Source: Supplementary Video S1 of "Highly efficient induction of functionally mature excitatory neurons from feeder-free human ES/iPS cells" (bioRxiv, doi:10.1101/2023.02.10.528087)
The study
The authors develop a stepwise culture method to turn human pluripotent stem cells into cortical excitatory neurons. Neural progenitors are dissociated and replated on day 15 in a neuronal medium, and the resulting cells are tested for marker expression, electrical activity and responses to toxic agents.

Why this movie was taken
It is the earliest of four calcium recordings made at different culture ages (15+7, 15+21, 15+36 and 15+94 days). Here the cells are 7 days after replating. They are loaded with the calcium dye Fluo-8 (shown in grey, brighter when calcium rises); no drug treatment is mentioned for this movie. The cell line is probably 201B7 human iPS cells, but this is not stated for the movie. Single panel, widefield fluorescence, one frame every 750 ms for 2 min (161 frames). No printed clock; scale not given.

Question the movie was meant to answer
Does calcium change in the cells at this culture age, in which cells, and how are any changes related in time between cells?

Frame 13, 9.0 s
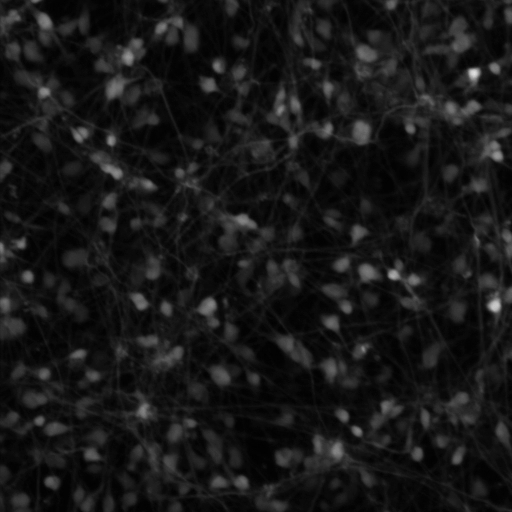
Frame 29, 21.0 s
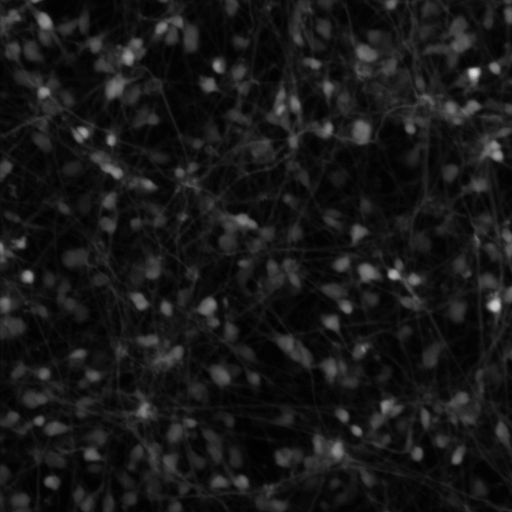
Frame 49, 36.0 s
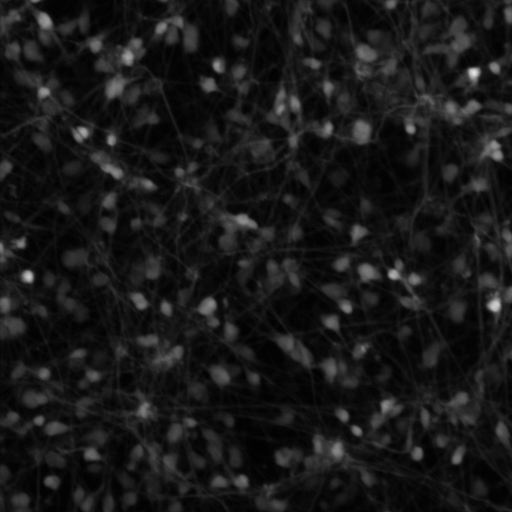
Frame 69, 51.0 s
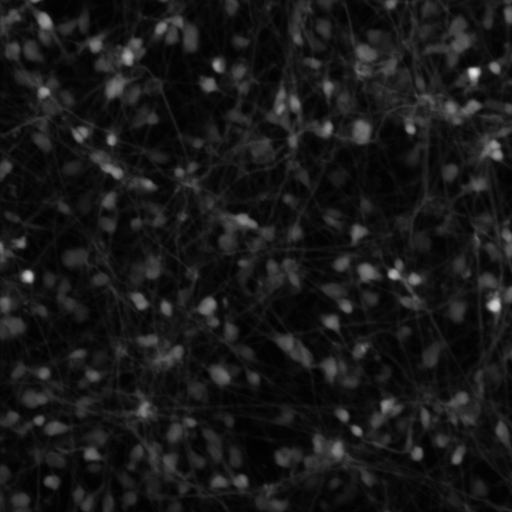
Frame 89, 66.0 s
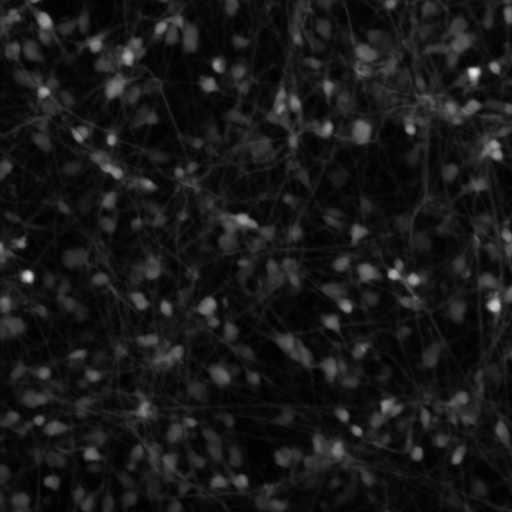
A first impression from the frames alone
Cells ratchet calcium upward in abrupt steps and hold it, instead of producing transients that decay. Several somata change from dim to clearly bright and stay there to the end: the soma left of centre is almost invisible at first and distinct by about 64 s, the right-hand cell of the bright pair appears after 42 s, and the junction soma stays raised after 78 s. Other cells in the same field clear a rise within seconds. The notes describe the rise as stepwise with little loss between steps. Inference: plateau depolarization, slow removal in immature cells, store-operated entry, or near-saturation of buffering could hold the new level. Cells of one age would then fall into a transient-and-clear mode and a step-and-hold mode, perhaps marking different maturation stages or cell types.

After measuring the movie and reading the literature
Young neurons add up slow-fading calcium steps
In one recording of week-old human stem-cell neurons, 30 of 278 cells climbed clearly in calcium signal, often in small steps; 20 of those 30 ended below their peak, so the steps are better read as slowly fading rises that pile up than as a permanent hold.

What could not be tested comes first: no drugs, voltage, markers, calibrated dye, longer recording or second movie per age were available, so no mechanism is shown.

The first reader saw correctly that some young neurons brighten in steps. All four named somata climb while nearby cells barely change. The junction cell is quiet for 76 s, jumps about 21 units in 3 s, holds for several seconds, then steps again. The left-centre soma brightens with its neurite. Drift, saturation, lamp and compression do not account for this.

The claim of a hold without loss is too strong. When steps pause, the junction soma falls by 0.72 units/s, the pair cell by 0.88 and the left-centre soma by 0.58. Of 30 climbers among 278 cells, 20 end more than 10% of their gain below peak. Falls steepen with level, as in a simulated leaky cell and unlike a simulated ratchet. The simplest account is that each rise fades slowly and the next arrives first.

Evidence on the other side is real. Ten of 30 climbers do not drop that far, 21 of 30 still have a positive slope in the last 30 s, and 17 of 83 cells show no measurable loss. The junction cell's first hold is flatter than its later fall predicts. Undetected small rises or brief sustained entry could explain these; neither was shown.

Two kinds of cell are not established. Cell medians fit one distribution better; segment and regression fits favoured two. Climbers lose signal more slowly by one measure and not by another.

Across movies, typical fall time is about 39 s here against 9, 17 and 7 s in the three older cultures, but an earlier measure put the 15+36 movie slower than this one. With one movie per age this is a lead only.

Thirty cells rise by more than 15 units and one falls. About 79% of the mean climb comes in the first 40 s, without more frequent detected rises. Light, washing or cooling at the start of recording may have shifted the cells; untested. S2 shows a weaker bias, S3 and S4 none.

The paper calls S1 'spontaneous firing-like Ca flux' and plots only a 15+36 raster. The nearest opened work reports age-dependent evoked durations in enteric neurons; long elevations and dye-induced slow signals are also known. What is left is a new example of ordinary summation.

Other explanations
1. Loss-free permanent latch in the 4 named cells: ~3%; at least 3 of the 4 fall clearly later. In a minority of the other climbers within 2 min: ~10%, not excluded.
2. Sustained entry (plateau depolarization, store-operated entry) in some cells, on top of leak: ~35% as contributor; for, flat 6-11 s holds and 17 of 83 non-losing cells; against, later declines. Untested.
3. Dye buffering or compression by Fluo-8 5 uM with probenecid: ~50% as contributor; same protocol at all ages, but loading per cell unknown.
4. Recording onset (light, washing, cooling) raises calcium: ~40% for the 30:1 bias; for, 20 of 30 climbers reach half-rise by 40 s; against, onset rate does not increase, 10 of 30 rise later, S3 and S4 do not climb. Untested.
5. Focus, lamp, drift, codec: <5%.
6. Cell types or maturation modes: ~10%; no markers.
7. Overloaded or dying cells: ~5%; they still show steps and partial recovery.
Contributors overlap.

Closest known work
Nearest opened: PMC13385724 (passages), hiPSC enteric neurons: duration of high-K+ evoked calcium responses changes with age (rises D22 to D29, then mostly falls). Same: stage-dependent duration. Differs: cell type, evoked. Left as new: the spontaneous staircase in early human cortical cells, in one movie.
PMC6927941 (opened): P12-17 mouse striatal neurons, spontaneous elevations up to 300 s involving store-operated channels. Same: long elevations. Differs: region, species, store release.
PMC2835761 (opened): fluo-4/BAPTA loading induced 10-100 s calcium spikes in SCN; dye warning.
PMC11452489 (opened): calcium transients driven by plateaus >200 ms; much shorter.
PMC9399774 (opened): spike inference from unitary calcium steps with a decay time, the same summation principle.
PMC10881400 (opened, passages): hPSC cortical neurons, sparse-to-synchronous activity; no decay or baseline in passages read.
PMC5671755 (opened), PMC5644055 (opened): no staircase found by keyword. PMC7642238 (opened): BrainPhys phototoxicity over hours; general concern only. PMC3893197: abstract only.

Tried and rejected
Fraction of step lost per second: depends on interval length; medians 0.104, 0.144, 0.062, 0.155/s for S1-S4, so S3 is slower than S1 here, against the age reading; segment fit favoured two groups. Single-tau deconvolution: overfits. Slope-versus-level regression: noisy (median rho -0.17, 28 of 84 without tau), favours two log-tau groups in S1, S2 and S4, and shows no climber/non-climber difference; its S1 median tau is still longest (50 vs 15, 24, 10 s). 'Non-losing' cells (17 of 83): 11 of 17 climb >15 units, likely contaminated by sub-threshold rises, not treated as a class. Focus, lamp, saturation, codec rejected.

